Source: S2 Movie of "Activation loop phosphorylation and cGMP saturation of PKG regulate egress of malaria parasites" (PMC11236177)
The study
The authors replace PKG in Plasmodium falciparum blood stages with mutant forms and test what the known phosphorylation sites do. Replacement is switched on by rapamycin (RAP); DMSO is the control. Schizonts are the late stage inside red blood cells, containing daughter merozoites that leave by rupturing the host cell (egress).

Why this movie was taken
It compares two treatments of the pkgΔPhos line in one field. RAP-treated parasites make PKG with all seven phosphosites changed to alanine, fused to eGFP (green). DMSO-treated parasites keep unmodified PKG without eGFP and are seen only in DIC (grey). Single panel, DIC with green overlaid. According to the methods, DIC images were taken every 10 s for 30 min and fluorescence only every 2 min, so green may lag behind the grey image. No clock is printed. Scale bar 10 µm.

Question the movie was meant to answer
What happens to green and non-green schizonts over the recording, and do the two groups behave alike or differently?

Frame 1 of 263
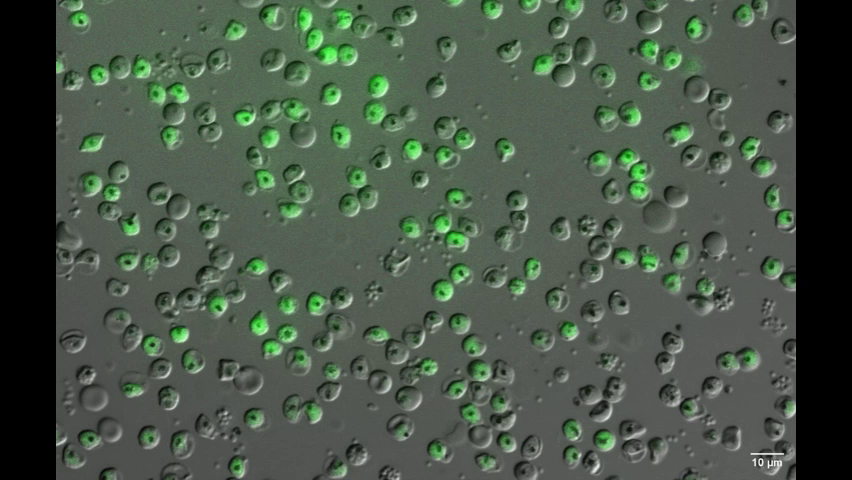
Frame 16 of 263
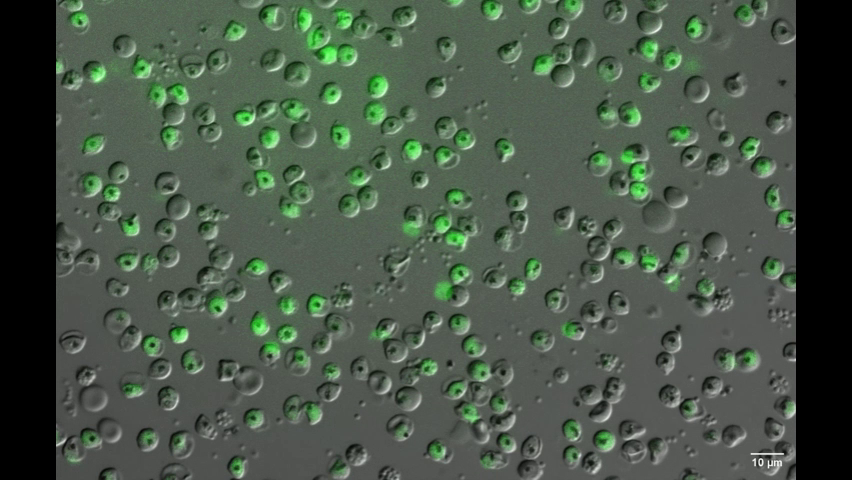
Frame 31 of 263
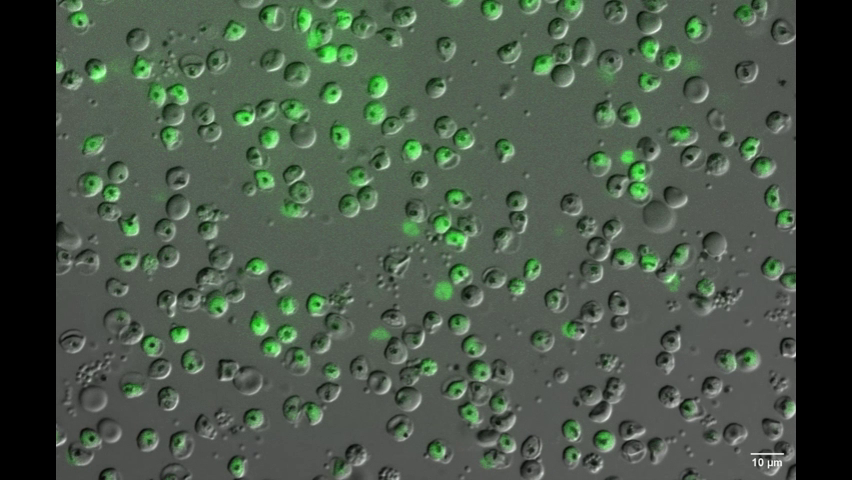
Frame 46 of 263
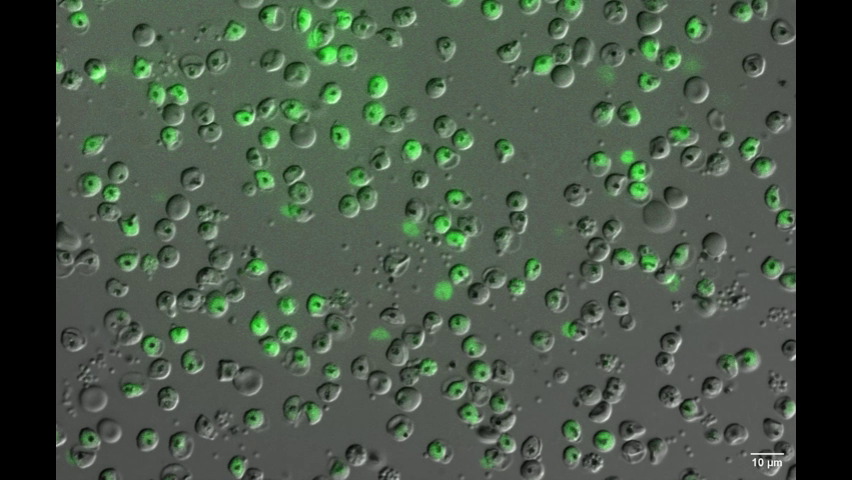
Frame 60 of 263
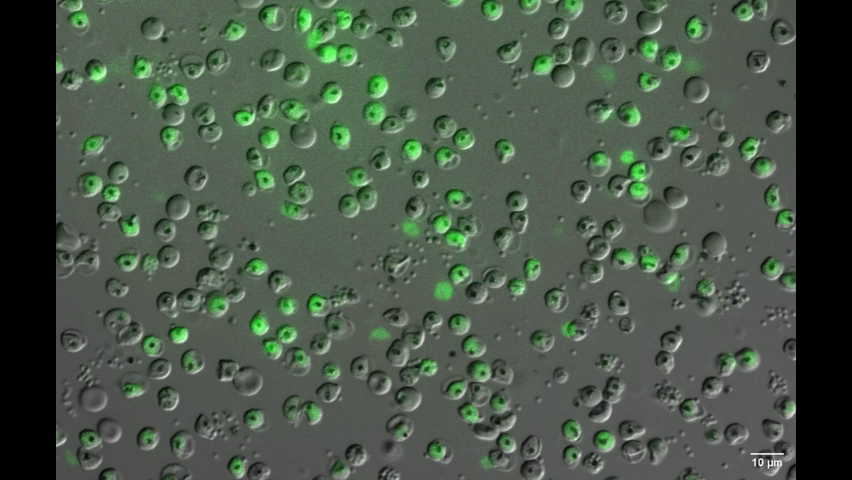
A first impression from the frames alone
Some mutant schizonts already look flower-like at the start and stay that way, so the hold may not always lie before vacuole rupture. Seen: both labelled cells have a scalloped or speckled, segmented look at frame 1 and keep it to frame 262. The unlabelled rosette has a similar look from frame 1 and scatters by frame 121. In controls the notes read a sudden flower as vacuole breakdown. Inference: by the same rule, some mutants may already have a broken vacuole and be stuck before red cell rupture, which would be a second, later stalling point. The simpler reading is fully segmented daughters inside an intact vacuole. The notes apply the flower rule to controls but assume the opposite for mutants, so this is unresolved.

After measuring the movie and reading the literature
Speckled mutants stay still; later stall not shown
Eight blocked malaria schizonts that look flower-like from the start kept their daughters packed and still to the end, whereas in four of five control flowers the daughters kept shifting, so the movie gives no support for a second, later stalling point, although without a membrane marker it cannot rule one out.

The test this claim needs, a vacuole-membrane marker or electron microscopy on the same cells, cannot be run on this movie. What follows is indirect.

Malaria schizonts leave in order: the vacuole breaks, daughters come loose inside the red cell, then the red cell bursts. The question was whether flower-like PKG mutants have already passed the first break.

The look is real. Cells A and B are segmented at frame 1 and at frame 262, and six further labelled cells picked by eye share it. It recurs in 8 labelled cells in S7 (T695E) and, uncounted, in S3 (Y214A).

Two corrections matter. The green layer is effectively a still: it does not shift or fade, and moving cells leave green ghosts, so lasting green says nothing about retention. And the comparison rosette is not equivalent: it keeps rearranging until it disperses. Successive-image correlation is 0.98-0.998 in 8 of 8 segmented mutants, as in plain labelled schizonts (0.98-0.99), but 0.76-0.90 in 4 of 5 control flowers or rosettes.

Results against a clean split: the fifth control rosette is equally still (0.993), 2 of 8 unlabelled S7 rosettes are still, single-step minima overlap, and the static overlay may inflate mutant values. Three of six labelled S1 cells with working PKG also persist, so persistence is not mutant-specific.

Speckle alone does not mean rupture: one S1 cell stays speckled for about half the movie before dispersing, and control cells F and U2 are speckled while still round.

The best reading, inferred at about 70%, is mature daughters packed in an unbroken vacuole. The paper's blot fits: this mutant releases no processed SERA5 even with zaprinast (Fig 1F), though it could miss a vacuole broken inside an intact red cell. The nearest published work saw an intact vacuole membrane in live schizonts under a PKG inhibitor; earlier work showed PKG is needed for SUB1 discharge. The paper says mutants remain trapped and its S1E stills show speckled labelled cells, but I found no comment on this morphology.

Damaged or lysed cells are the main rival (about 18%); 150,262 is the most open. One labelled cell, 374,112, loses its outline by frame 255 and leaves a cluster, perhaps lysis, perhaps rare egress. A second stalling point is not supported, and not excluded.

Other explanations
1. Damaged, dead or prematurely lysed schizonts. For: compact bodies, no obvious host rim around several, complete immobility, three persistent S1 cells, still rosettes among controls. Against: no direct evidence of lysis. About 18%; best fit for 150,262.
2. Vacuole already broken, held before red cell rupture (second stall). For: flower-like look; still rosettes show an open cluster can be static. Against: frozen packing in 8 of 8; no SERA5 P50 release with zaprinast, although a supernatant assay could miss vacuole rupture inside an intact red cell. About 8%.
3. Overlay or compression artefact. Residual fine pattern at empty green ghosts: high-pass SD about 3-6 at most, 9.8 at one with a neighbour nearby, against about 15-22 in cells. A static residue may inflate labelled-cell stillness; it does not create the segmentation. As the main cause about 4%.

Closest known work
Nearest: PMC13183284 (opened at passages): live schizonts with a vacuole-membrane marker under PKG inhibitor C1 did not egress in 30 min and the membrane stayed intact. Same: PKG block, live. Differs: inhibitor not mutant, membrane marked.
PMC3649973 (opened at passages): PKG inhibition blocks SUB1 and microneme discharge and egress; vacuole rupture placed downstream. Differs: drugs, biochemistry.
PMC11731718 (opened at passages): C2-arrested schizonts have a rounded vacuole; in EM most show a vacuole membrane and 93-94% a clear vacuole/cytosol contrast. Differs: PP1 study.
PMC8167364 (abstract opening only): MSA180 loss mimics SERA6 loss; SERA6 enables host-cell rupture, the kind of later stall proposed.
Left as new: only the DIC comparison of pattern stillness in 8 ΔPhos cells; no new biology.

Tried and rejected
Watershed size and texture segmentation: merged neighbours for several target cells. Radial diameter: does not separate the flower-like cells and fails with neighbours. First-to-last correlation as discriminator: rejected, because still rosette G (0.76) overlaps labelled cells; lag-1 used instead. Green persistence as evidence of non-egress: rejected, green is static. Green ghosts as hidden egress: eight ghost sites followed to frame 60; in most the cell visibly slides away and no merozoite burst was seen; 379,353 slides out of its crop. Nine labelled sites had first-last correlation below 0.5; not all were individually followed. Searches for a dedicated vacuole poration or rounding paper did not return the one sought.

